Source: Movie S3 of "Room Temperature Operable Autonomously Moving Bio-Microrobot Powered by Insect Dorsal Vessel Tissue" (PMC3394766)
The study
The authors excise the whole dorsal vessel, a muscular tissue, from inchworms (larvae of the moth Ctenoplusia agnata), place it on a soft silicone (PDMS) microstructure, culture the assembly at 25°C, and test the tissue as an actuator for a small robot.

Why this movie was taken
It is the low-magnification view of the prototype, used to look at the base of the microstructure. The base is 12.5 mm long, 0.90 mm wide and 0.30 mm thick, and carries two rows of micropillars (72 in all, each 100 µm in diameter), with the tissue assembled onto the pillars. After 30 days of culture the prototype was laid on its side with tweezers so the base could be seen better. Single panel, zoom microscopy, no fluorescent marker; colours are not reporters. No stimulation is described for this recording. Scale bar 1 mm. The frame interval is not stated and no clock is printed.

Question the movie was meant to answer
Does the shape of the base change over time with the tissue attached, and if so, where, how much and with what timing?

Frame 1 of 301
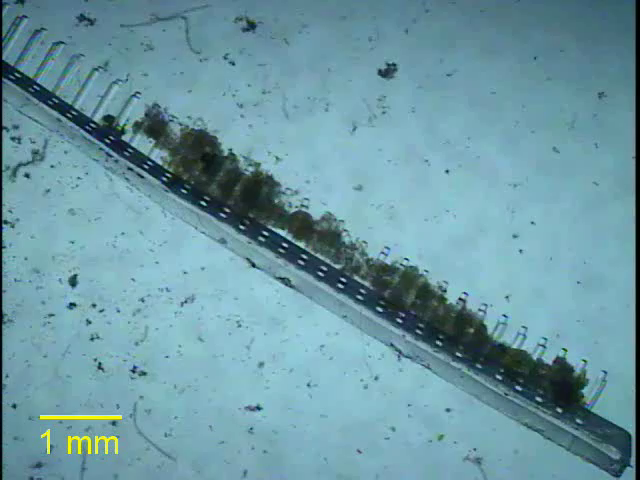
The dorsal vessel is the caterpillar's heart, a tube of striated muscle that pumps hemolymph along the back. In other insects its beat is myogenic: pacemaker activity arises in the muscle itself, spreads from cell to cell, and raises calcium to drive shortening. An excised vessel can therefore keep beating without nerves, and lepidopteran tissue tolerates culture near room temperature. Here the vessel grips two rows of flexible pillars, so any shortening along its length should pull the pillars together and bend the soft base, with the silicone's elasticity re-extending the muscle during relaxation. The movie tests whether tissue cultured for 30 days still produces enough force to do this.

The tissue persists as a lumpy, nearly continuous cord about 6–7 mm long, embedding the pillars along much of the base and leaving those toward one end bare. The lumps are probably attached fat body and pericardial cells around the muscle, which cannot be resolved at this magnification. The base already bows gently, concave toward the tissue, which fits resting tension, but one frame cannot separate tone or an ongoing contraction from passive recoil, tissue remodelling or a bend set in the silicone. Beating cannot be judged yet.

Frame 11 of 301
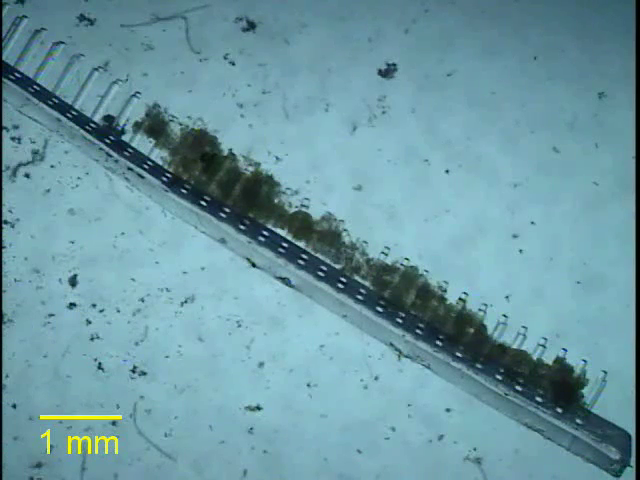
The dorsal vessel is beginning to relax, so the movie has probably opened within a contraction. The middle of the base, under the tissue, holds its deepest bow for about five frames and then starts to ease back toward the tissue side, by only about 2 µm so far. The free tip moves the opposite way, away from the tissue side, so the base is straightening rather than the whole device drifting; debris on the dish floor stays still.

This is what falling muscle tension should do. As calcium is cleared and cross-bridges detach, the silicone's elasticity can pull the pillars apart again and re-extend the muscle. The movement is far too small to see by eye at this magnification, and the tissue cord keeps its grip and outline.

The opening bow was therefore partly active. Most of it remains, and steady tone, remodelled tissue or a set in the silicone could each account for that larger part. One small relaxation does not yet show that the tissue beats.

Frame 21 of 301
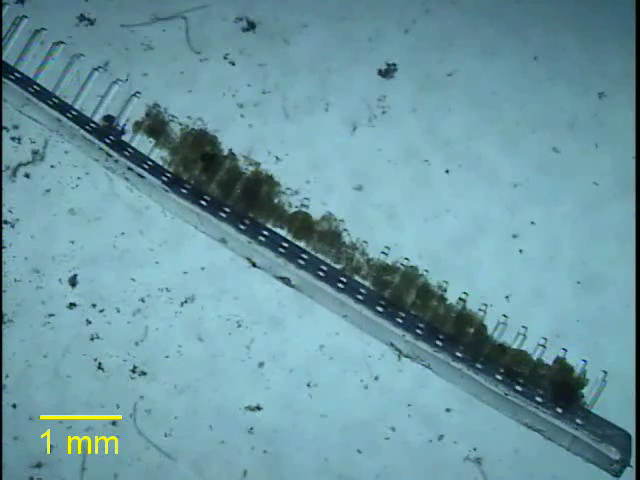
The dorsal vessel keeps relaxing. The middle of the base creeps back toward the tissue side by another 2–3 µm, passing the halfway point of its return near frame 17, and the free tip settles slightly the other way. The base is thus becoming a little less concave toward the tissue, as expected if the muscle is lengthening and the bent silicone is unloading.

The return is gradual, spread over more than ten frames. Relaxation in muscle is often slower than shortening, because calcium must be pumped away and cross-bridges must release before the elastic load can stretch the fibres. The viscous medium and friction with the dish floor may slow the base further, but this is a guess.

The tissue stays attached, and the pillars it grips ride along with the base. The larger, lasting bow hardly changes, so active tension contributes only a small part of the total curve.

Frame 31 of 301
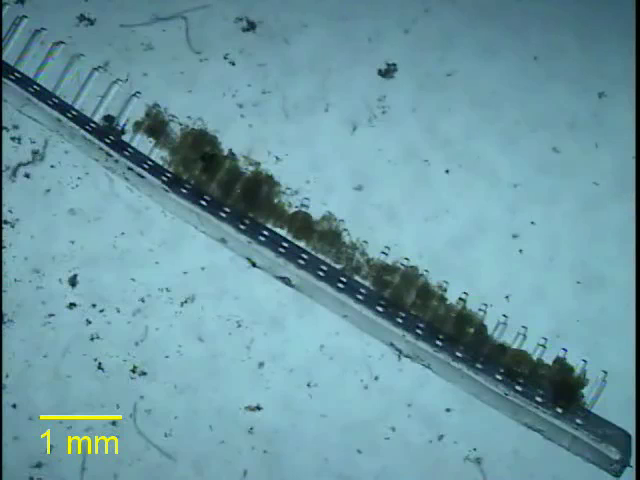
The dorsal vessel finishes relaxing and comes to rest. The base gains its last micrometre or so of straightening by about frame 25 and then holds one shape to the end of the interval, with the middle and the free tip both steady. At the level of the muscle, this fits cells with low calcium and few cycling cross-bridges, stretched back to the length set by the elastic base.

The base is still concave toward the tissue in this resting state. That remaining bow cannot come from the contraction that has just ended. Constant tone, shortening of the tissue during culture or a set in the silicone all remain possible, and a fixed curve cannot separate them.

The plateau gives a baseline. Any new shortening should push the middle of the base away from the tissue again and lift the tip toward it.

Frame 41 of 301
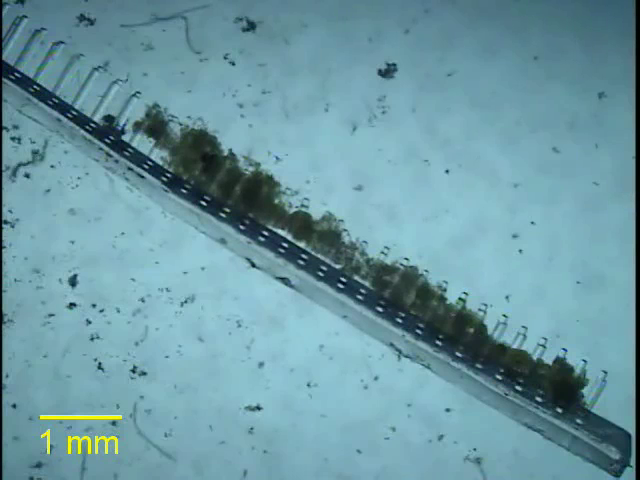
The dorsal vessel contracts. Between about frames 36 and 40 the tissue draws together along its length: the thick part on the bare-pillar side shifts toward the free tip, and the part beyond the middle shifts back to meet it, each by a few micrometres. The pull, carried by the pillars above the base, bends the silicone. The middle of the base moves about 4–6 µm away from the tissue while the free tip moves about 3 µm toward the tissue side, so the bow deepens.

Most of this happens within three or four frames, much faster than the return seen earlier. Rapid shortening and slow re-extension are what muscle working against a spring should give. The movement is therefore best read as a muscle twitch, and it directly supports contractility after 30 days.

Lengthwise convergence of the tissue shows that at least part of the work goes along the vessel rather than only into squeezing the tube. What triggered it is not visible.

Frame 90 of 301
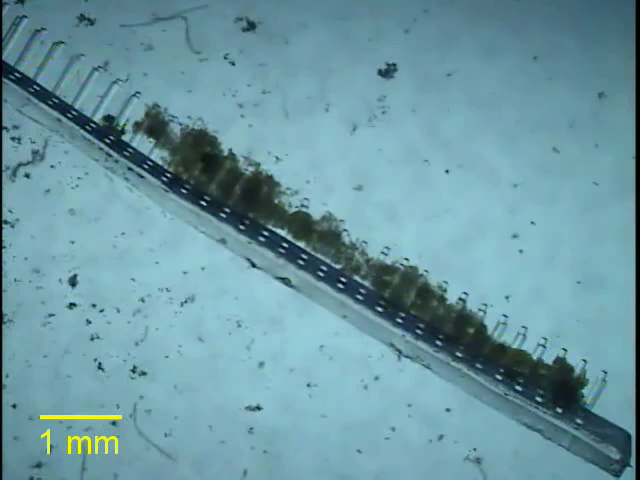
The dorsal vessel completes one contraction and starts another. It holds the base in its deeper bow until about frame 53, lets it recoil over roughly the next ten frames, rests near its earlier relaxed shape, and then shortens again at about frames 80–83. At frame 90 the tissue is contracted: the middle of the base again lies several micrometres farther from the tissue than at rest, and the tip slightly nearer the tissue side.

The two shortenings are about 45 frames apart and alike in size and place. Repetition with full recovery between makes slow contracture or drift of the device unlikely and fits a beating heart. No stimulation is described, so the beat is probably spontaneous. In fly larvae the early heart can beat without neural regulation (PMC11699522), but nothing here shows whether muscle or leftover nerve cells set this rhythm.

The resting shape returns almost exactly, so the tissue has neither slipped along the pillars nor lost tension.

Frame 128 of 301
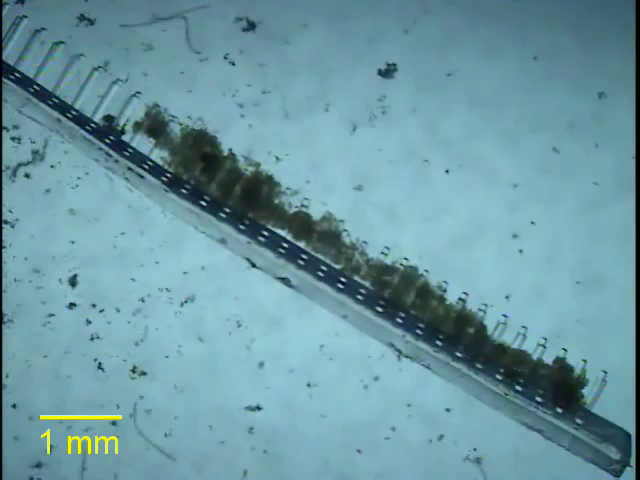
The dorsal vessel relaxes and beats again. The base recoils from about frame 94 and is near its resting shape by about frame 103. It stays there until the tissue shortens once more at about frames 120–123, some 38 frames after the previous onset. At frame 128 the muscle is contracted, with the middle of the base displaced about 5–8 µm away from the tissue and the tip about 4 µm the other way.

The displacement has a clear shape along the device. It is largest beneath the middle of the tissue, fades to nothing about 1.5 mm from the free tip, reverses at the tip, and nearly vanishes beneath the bare pillars. Bending is therefore concentrated where muscle spans the pillars, as expected if tension in the cord acts above the base and curls it.

The stout pillars beside the bare end hardly tilt, probably because little muscle pulls there.

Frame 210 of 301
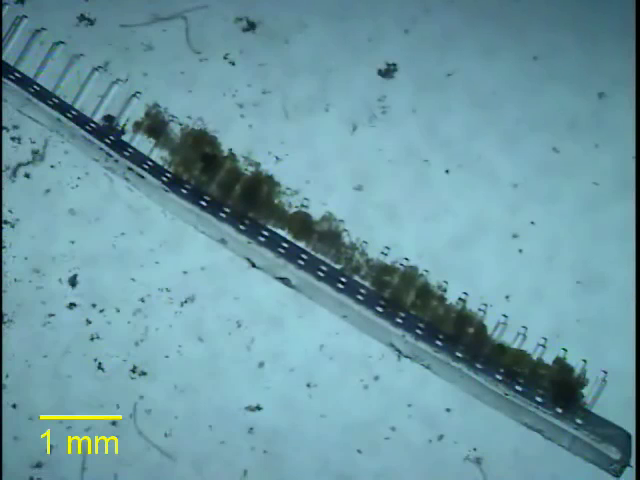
The dorsal vessel goes through two more relaxations and two more contractions. After the previous beat it re-extends over about frames 136–150, shortens at about 162–165, re-extends gradually by about 190, and shortens again at about 201–206. Frame 210 again falls in the contracted phase, with the base more deeply bowed beneath the tissue.

The onsets are about 44 and then 38 frames apart, so the rhythm is regular but not clock-like. The first of these beats bends the base a little less and is released early, while the second is back to the usual size. Such variation could come from changes in calcium release or in how much of the muscle is recruited, but neither is visible here.

The base returns to the same resting bow between beats, with no sign of fatigue, contracture or detachment. The silicone thus works as the muscle's antagonist, storing a little elastic energy in each shortening and probably helping to re-stretch the tissue.

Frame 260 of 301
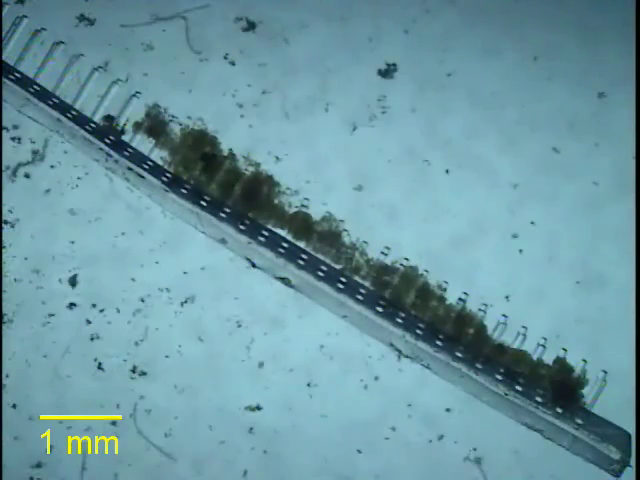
The dorsal vessel relaxes and then contracts once more. The base straightens slowly over about frames 217–231, rests, and is bent again when the tissue shortens at about frames 247–251, some 46 frames after the previous onset. The muscle still holds the base in its deeper bow at frame 260. Shortening again takes about four frames, against ten or more for the return.

Fibre direction may limit how far the base moves. If some fibres run around or obliquely along the tube, as is a common arrangement in insect hearts, part of the work would narrow or twist the vessel rather than pull the pillars together. Yet the tissue on both sides of the middle again draws inward, so the force is not purely circumferential.

The movement stays at several micrometres, small beside the lasting bow. A 0.3 mm base is stiff in bending, so the muscle probably develops tension with very little shortening.

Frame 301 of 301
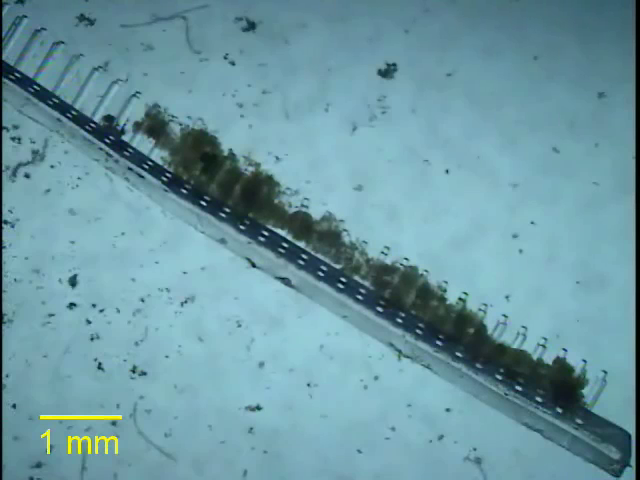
The dorsal vessel finishes one beat, rests, and ends the movie in another. The base recoils at about frames 264–273, holds its resting bow, and is bent again at about frames 292–297, about 46 frames after the previous onset. In the last frame the tissue is contracted, with the middle of the base again displaced away from it and the free tip lifted toward the tissue side.

The size and pattern of bending match the earlier beats, and the resting shape between them has not drifted. The tissue therefore neither tires nor loosens its hold over the recording. Its sharp onset, held phase and slower release look like repeated coordinated contractions of much of the cord rather than flicker in one small patch.

The lasting bow remains unexplained. Cutting or chemically relaxing the tissue would show how much of it is muscle tone and how much is a set in the silicone.

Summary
The dorsal vessel is a caterpillar's heart. Here, tissue cultured for 30 days grips soft pillars and still beats, and each beat bends the base slightly. The movie opens in a contraction that relaxes by about frame 25. Further contractions follow, half complete at about frames 38, 83, 121, 165, 203, 249 and 295. In each, the tissue draws together along its length, the middle of the base moves away from it and the free tip moves toward the tissue side, deepening a bow that is already there. Shortening takes about 3–5 frames; the contracted state lasts about 14–21 frames (half to half), and re-extension is slower. The silicone's recoil probably helps stretch the relaxed muscle. Frames 1, 41, 90, 128, 210, 260 and 301 all fall in contractions.

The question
Yes, the base changes shape, rhythmically and by micrometres. The shift is largest beneath the middle of the tissue, about 5–8 µm, vanishes about 1.5 mm from the free tip, reverses to about 2–5 µm at the tip, and is small under the bare pillars. Debris stays still and the tip moves opposite to the middle, so this is bending rather than drift. The paper's high-magnification movie (S4) shows the base moving about 9 µm with a similar rhythm. Beats start every 43 frames on average (38–46). If the file plays in real time at about 30 frames per second, that is roughly 1.4 s, but the frame interval is not stated. Compression makes the relaxations step-like, so their timing is uncertain by several frames.

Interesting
1. The rhythm persists after 30 days without described stimulation, which suggests that a pacemaker and calcium cycling survive. In fly larvae the early heart beats without neural regulation (PMC11699522). I am confident of the rhythm but only moderately of its origin, because nerve cells could remain attached. Blocking nerve activity with tetrodotoxin while imaging calcium would test this.

2. The bending is tiny for a cord over 6 mm long. The tissue's lengthwise convergence is also only about 10 µm, so the muscle may work nearly isometrically against stiff silicone. Part of its work may twist or narrow the tube; another movie of this study (S2) is described as twisting contractions. I am moderately sure of the stiffness explanation. Thinner bases, actin staining and pillar-tip tracking would separate these.

3. The base bows toward the tissue even between beats, and this resting shape does not drift. Sustained tone or shortening during culture may cause it, but a set in the silicone or original placement could too. My confidence is low. Earlier images, then relaxing or cutting the tissue, would decide.

